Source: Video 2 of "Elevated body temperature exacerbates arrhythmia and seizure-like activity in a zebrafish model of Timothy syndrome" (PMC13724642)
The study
The authors made zebrafish carrying a cacna1c mutation (G419R, in an L-type calcium channel gene) matching one found in Timothy syndrome patients, and examined heart function, brain structure, gene expression and behaviour in embryos and larvae.

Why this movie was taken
It is the wild-type example of a pair; the companion Video 3 shows a homozygous mutant. Larvae were anaesthetised with tricaine to stop body movement and the heart was filmed under a microscope with a high-speed camera at 100 frames per second. The image is greyscale with no fluorescent marker described. The drawn blue box marks the atrium and the orange box the ventricle; brightness in regions over the chamber walls was used to measure contractions. Single panel, slowed to half speed; many file frames are repeats. No clock or scale bar is visible in the frames supplied. Age and temperature are not stated for this clip; related recordings were at about 3 to 5 days post-fertilisation.

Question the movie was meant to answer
How do the atrium and ventricle each contract over time in a wild-type larva, and how do their rhythms relate?

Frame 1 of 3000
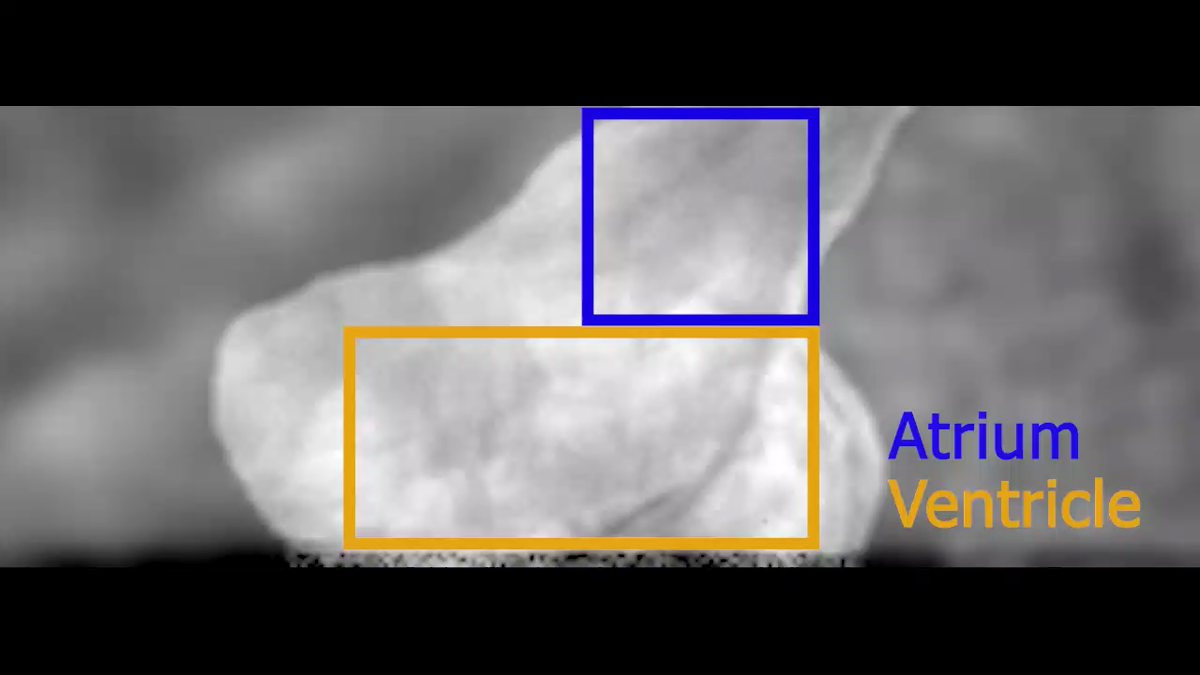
The larval zebrafish heart is a two-chambered pump in series: venous blood enters a thin-walled atrium, crosses the atrioventricular canal and leaves through a more muscular ventricle. From other work, pacemaker cells at the venous pole start each beat, the impulse spreads across the atrium, pauses at the canal and then crosses the ventricle quickly (PMC7914448), so the ventricle has time to fill before it contracts. In each cardiomyocyte, L-type channels encoded by cacna1c admit calcium during the action potential plateau, which drives contraction, and their inactivation helps end it. Classic Timothy syndrome mutations impair that inactivation; in cultured cells the human G419R channel instead opens at more negative voltages and carries a larger peak current, although it inactivates faster (PMC8165229). Either change can raise calcium entry and may threaten one-to-one conduction. This wild-type larva therefore sets the reference rhythm, read from unlabelled movement in each chamber; tricaine stills the body but may itself depress the heart.

At this instant the ventricular region holds a broad grey, mottled area and the atrial region is crossed by faint oblique bands. A dark curved line crosses the ventricular region, probably a wall fold or the edge of an overlapping chamber. The smooth bright outline appears to be a lightened area added over the heart, so its shape says nothing about how full either chamber is, and one still frame cannot establish the phase of either chamber.

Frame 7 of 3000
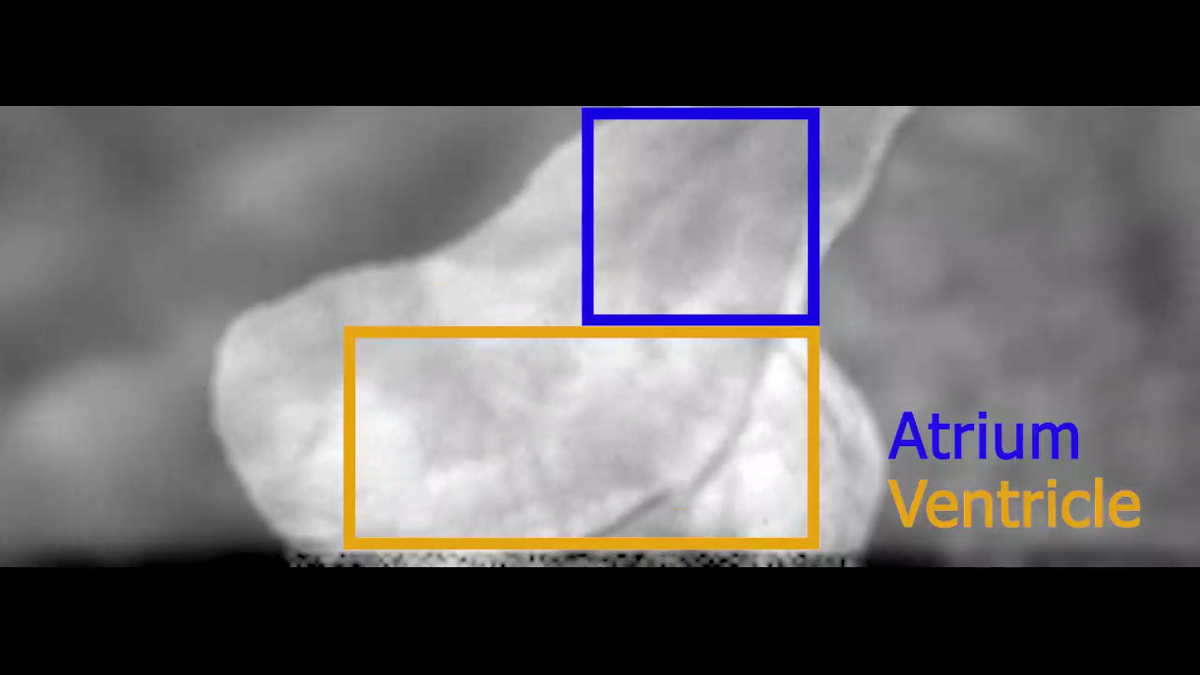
The ventricle is starting to clear while the atrium begins to darken, as expected when one chamber ejects and the other starts to refill. Over at most six camera frames, about 60 ms or less given the repeats, the ventricular region becomes paler, first at its end away from the atrium, and its mottled pattern rearranges. Just beyond that end, the tissue darkens instead. If red cells are what absorb the transmitted light, blood is probably leaving the ventricle toward the outflow tract, but myocardial thickening or tilt could also change brightness, and without a label these cannot be fully separated. The atrial region's oblique bands darken, so neither chamber is quiescent.

The bright outer outline stays fixed, but the darkening tissue lies on both sides of it, which fits a highlight laid over the image better than a wall or sac. The interval covers only a fraction of one beat, so it cannot yet show atrioventricular order.

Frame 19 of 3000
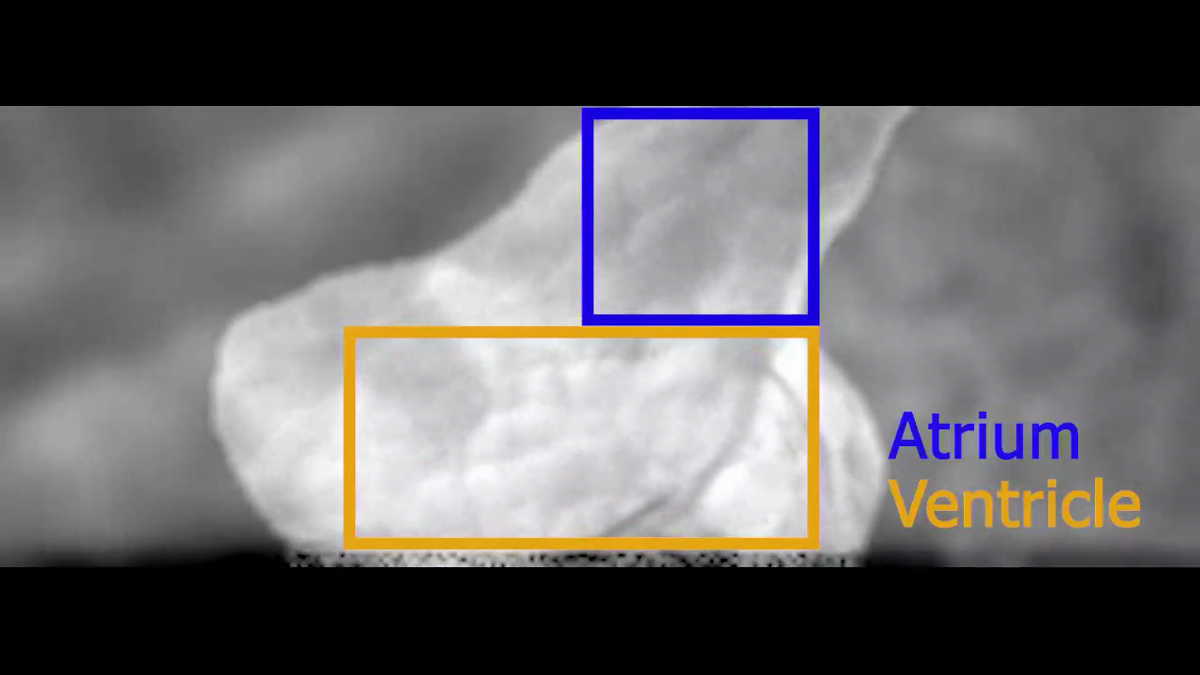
The ventricle has cleared and now stays pale while the atrium keeps refilling, so the two chambers are in different phases of one beat. Over about 120 ms or less, the middle of the ventricular region loses its grey patch and lightens early, while the atrial region darkens progressively, most clearly by the end. If blood is absorbing the transmitted light, the ventricle has probably ejected while the atrium refills, but wall thickness and tilt also alter brightness, so that phase assignment is a guess.

The tissue just beyond the ventricle's far end is dark early in this interval and pale again by its end. A dark pulse there as the ventricle clears is what blood passing into the outflow tract, probably the bulbus arteriosus, would give. A grey, rounded patch with a bright, curved border stands out at the same end of the ventricle. It darkens little itself; mainly the tissue around it clears, so it is probably blood left in the chamber or its outlet. The dark curved line barely moves, weakening my suggestion that it is a chamber edge. Atrioventricular order needs complete, repeated beats.

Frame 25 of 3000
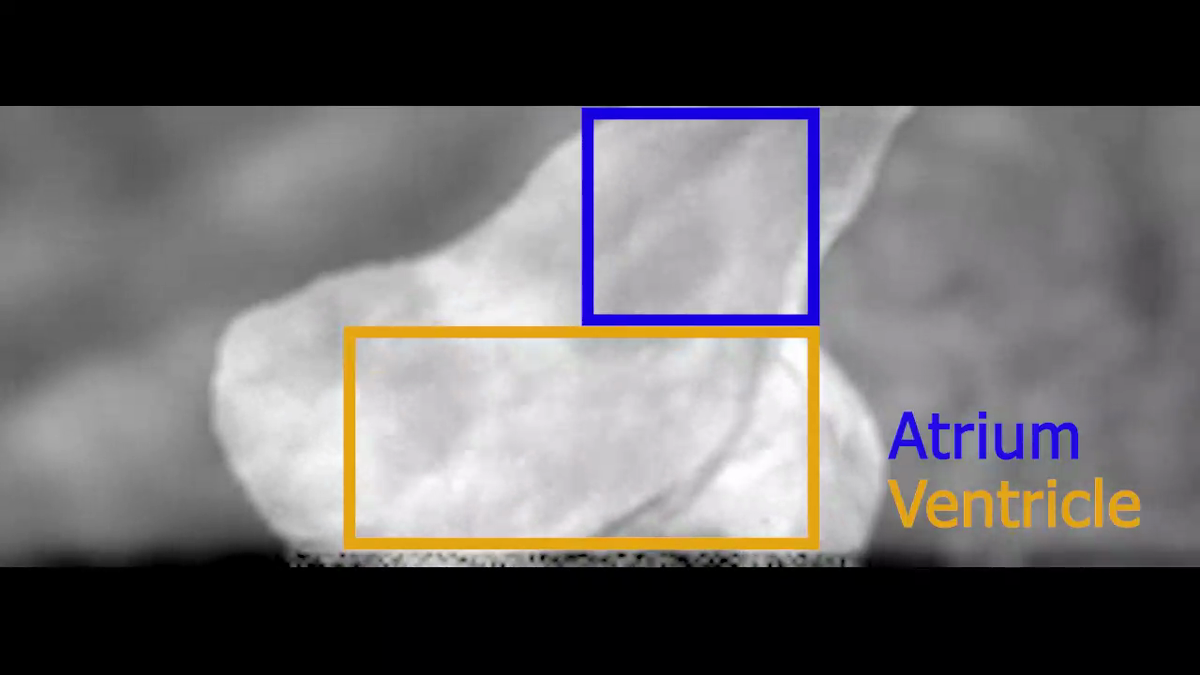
The atrium has started to contract from its far end, pushing its contents toward a relaxed ventricle. Over about 60 ms or less, the far end of the atrial region pales while the end nearest the ventricle gets darker still, and the ventricular region beside it darkens sharply, before the rest of that chamber turns more evenly grey. If blood is what darkens the tissue, a wave of shortening atrial cardiomyocytes is sweeping blood from the inflow end to the canal. The whole-atrium brightness changes little so far because one end lightens as the other darkens. Tissue thickness and tilt could contribute, but a dark front moving along the expected flow path is hard to explain by tilt alone.

The rounded grey patch at the far ventricular end merges with the surrounding grey as its bright border fades, which fits inflow rejoining blood left in the chamber. The new grey stops mostly at the dark curved line, so I was too quick to doubt that line as a chamber edge. Opposite changes in both directions support alternating chambers, but not yet their conduction delay or beat-to-beat regularity.

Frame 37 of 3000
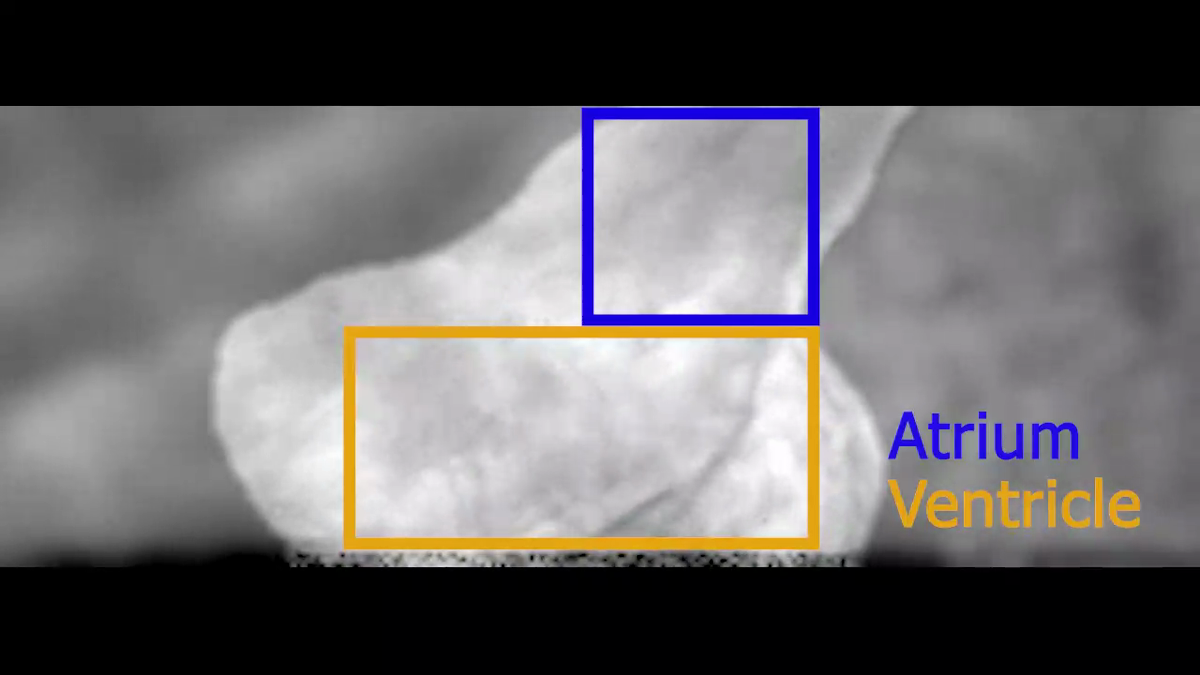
The atrium finishes emptying and the ventricle reaches its fullest, after which the atrium's far end already begins to refill. Over about 120 ms or less, the atrium's ventricular end turns from dark to pale, about five file frames after its far end did, and the grey that had gathered beside the canal clears. The rest of the ventricle, its middle and far end, becomes its darkest. If blood causes the darkening, a bolus has passed the junction and now lies deep in the ventricle, leaving bright patches beside the atrium. By the end the far atrium has darkened again, so there is no real pause between atrial shortening and refilling. I cannot see the canal or its valve directly.

Taken as whole chambers, the atrium brightens while the ventricle darkens, so simple opposition holds; near their junction both brighten, which shows how one mean value hides movement within a chamber. The dark curved line stays almost still, with bright patches on both sides of its upper part, so the grey boundary I used to support it as a chamber edge was partly transient. A full beat is still needed to time the chambers against each other.

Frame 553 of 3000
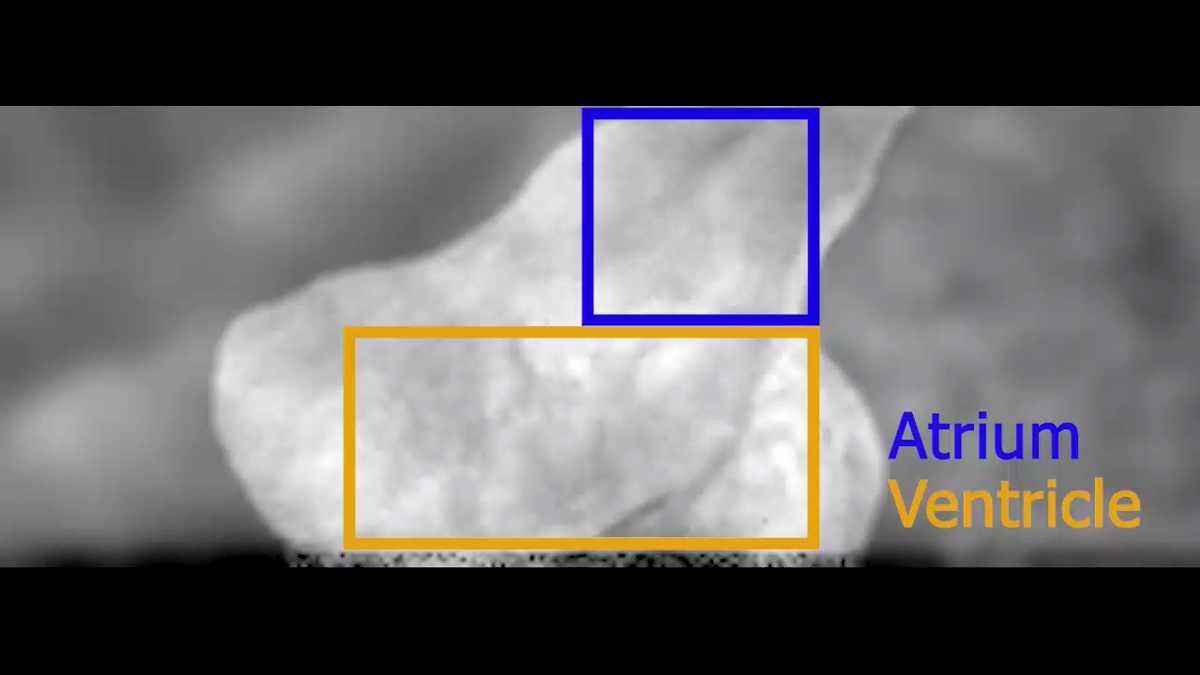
The heart repeats the same alternation beat after beat, and every atrial emptying is followed by one ventricular ejection. Since the last note the atrium has emptied 15 times at intervals of 33 to 36 file frames, with one ventricular cycle for each. The mean is close to 34.7 file frames, at most about 350 ms, or at least about 173 beats per minute.

In the latest cycle the ventricle clears to its palest while the atrium refills, and tissue beyond its far end darkens briefly as it does so, consistent with ejection into the outflow tract. Grey then builds in the ventricle beside the atrium, becoming strong as the atrium's far end pales. It spreads through the chamber before the atrium's near end has paled. If blood causes the darkening, most of this filling is delivered by atrial contraction.

In the current frame, the ventricle is grey with bright patches near the junction, the filled state that precedes ejection. This shows one-to-one coupling with little beat-to-beat variation, as expected of intact pacemaking and conduction. Mechanical timing is all that is seen; the electrical delay is not recorded.

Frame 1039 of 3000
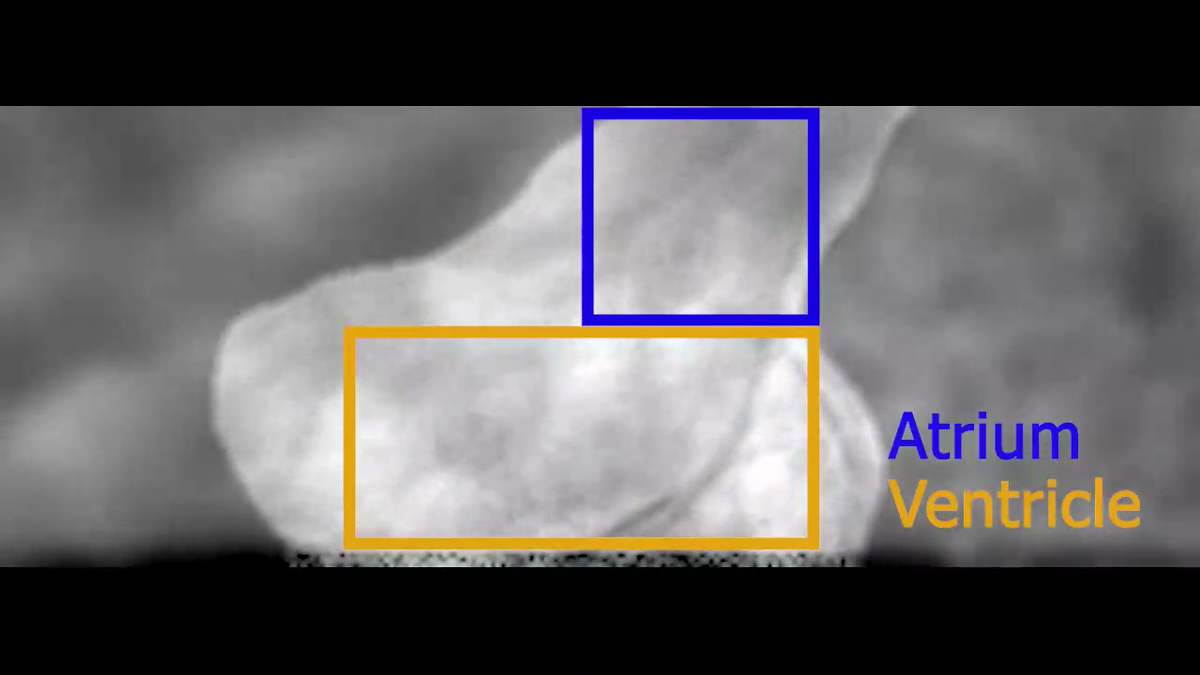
The heart has run the same sequence for 14 more beats, about 34.5 file frames apart, with no atrial beat failing to reach the ventricle. The atrium darkens first at its end away from the ventricle, then throughout, while the ventricle clears. If blood causes the darkening, venous blood is entering at the inflow while the ventricle ejects. Refilling is slow and takes most of the cycle, but emptying is quick and directional: the far end pales first, the near end is then at its darkest, and it pales about five file frames later (50 ms or less) as the ventricle turns evenly grey. A contraction wave travelling from the inflow toward the canal explains this better than simultaneous shortening of the whole atrium. In other zebrafish hearts, excitation also crosses the atrium from the pacemaker region toward the canal (PMC8558220).

Now the atrium is darkening again from its far end while the ventricle is still grey, and the tissue beyond the ventricle begins to darken, so ejection is probably just starting. The steady interval and the absence of missed ventricular responses fit intact pacemaking and conduction.

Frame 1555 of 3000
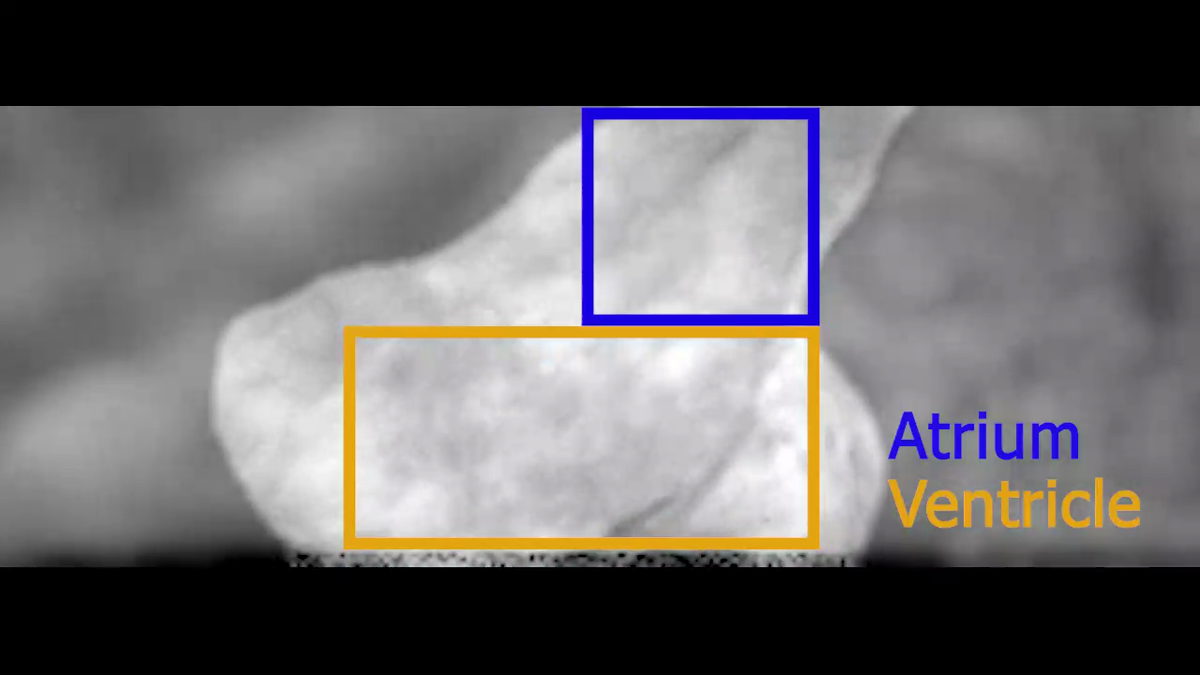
The heart keeps its one-to-one sequence about 15 beats later, with the atrium now nearly emptied into a filled ventricle. The atrium stays dark while the ventricle clears, then pales within about ten file frames (100 ms or less), from its far end to its near end. As the far end begins to pale, grey first deepens in the ventricle beside the atrium and then spreads through it. If blood causes the darkening, this is inflow across the atrioventricular canal, driven by the arriving atrial wave.

The ventricle then stays grey until after the atrium has begun to darken again. Its clearing trails atrial paling by about 14 file frames (140 ms or less), roughly two fifths of the cycle. This mechanical lag includes filling and cardiomyocyte shortening as well as conduction delay, so it cannot be read as the electrical delay alone. The lag changes by only about one file frame between beats, which argues against progressive conduction slowing. Over this stretch the beat interval stays near 35 file frames and no ventricular response is missing.

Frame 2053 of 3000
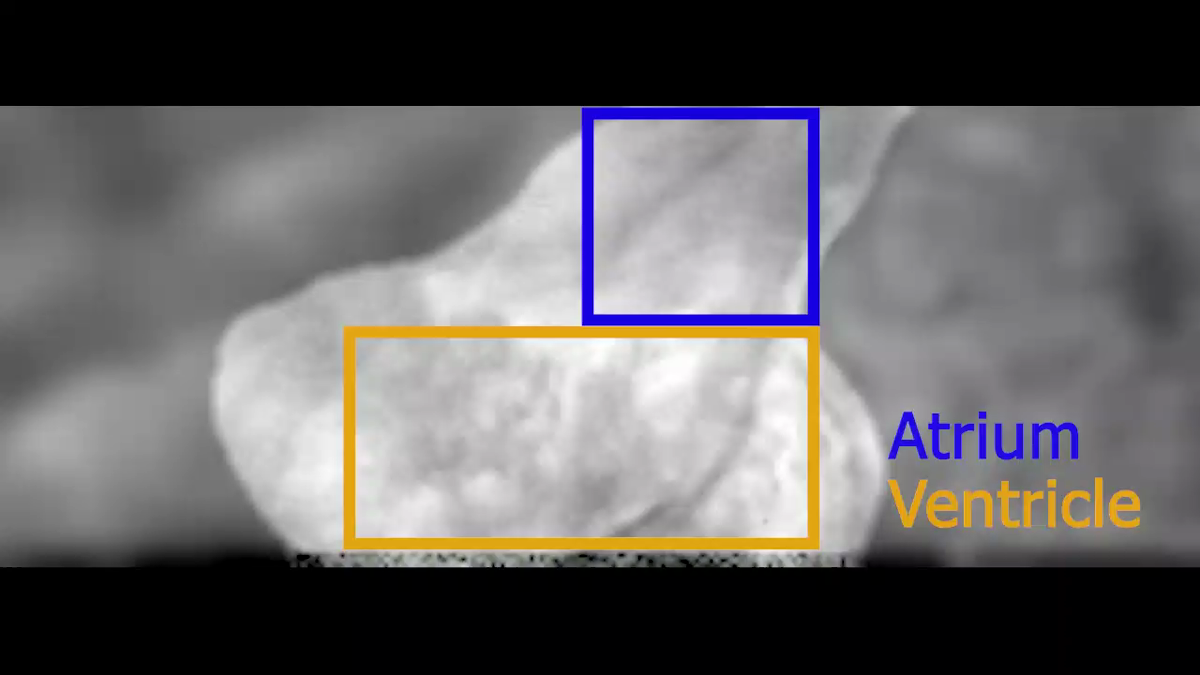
The heart is still passing each beat from atrium to ventricle about 14 beats later, with ejection now beginning again. The ventricle clears within about nine file frames (90 ms or less) while the atrium darkens, then stays pale as the atrium remains dark. If blood causes the darkening, ventricular cardiomyocytes eject quickly during atrial filling, and the brief darkening of tissue beyond the ventricle's far end marks blood leaving through the outflow.

Grey then returns beside the atrium in two steps. It builds slowly while the whole atrium is still dark, in step with the near end of the atrium, so it may belong to the filling canal region rather than to the ventricle proper. It then deepens sharply just as the atrium's far end pales, and spreads as the rest of the atrium follows. The sharp step is therefore probably atrial contraction; only the slow step could be passive filling.

Now the atrium is darkening from its far end again while the ventricle remains patchily grey, close to its state one beat ago. Each beat since the last note, at about 35 file frames, has its own ventricular response.

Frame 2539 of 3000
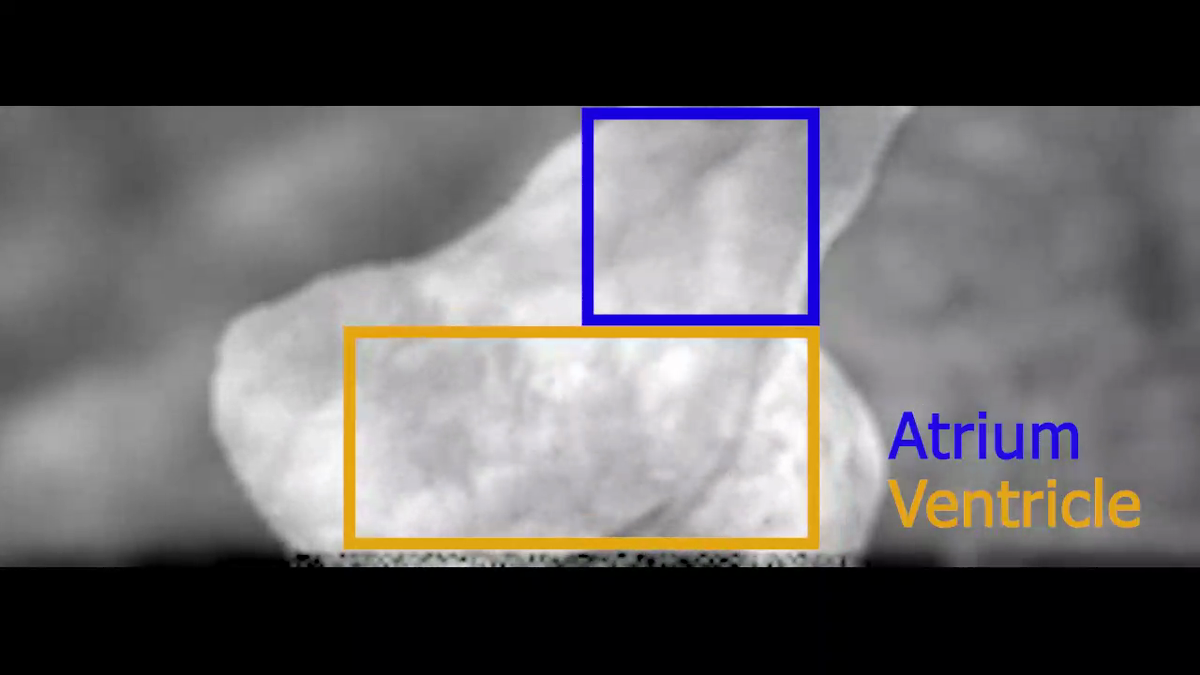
The heart is still delivering each atrial beat to the ventricle about 14 beats later, and this cycle catches the handover clearly. Grey deepens in the ventricle beside the atrium as the atrium's far end starts to pale, while its near end is still at its darkest. The near end then pales within about five file frames (50 ms or less) as grey spreads through the ventricle, and the same sequence recurs at the end of the cycle. If blood causes the darkening, atrial cardiomyocytes are shortening in order from the inflow end and driving blood across the canal, which supports filling from the junction.

In between, the atrium refills from its far end before the ventricle clears, and it stays dark while the ventricle is palest, so relaxation of one chamber overlaps contraction of the other.

This beat lasts about 35 file frames, like those before it; the mean since the last note is about 35.3, slightly longer than at the start of the clip. No ventricular response is missed across these beats, consistent with intact atrioventricular conduction, though electrical delay remains unmeasured.

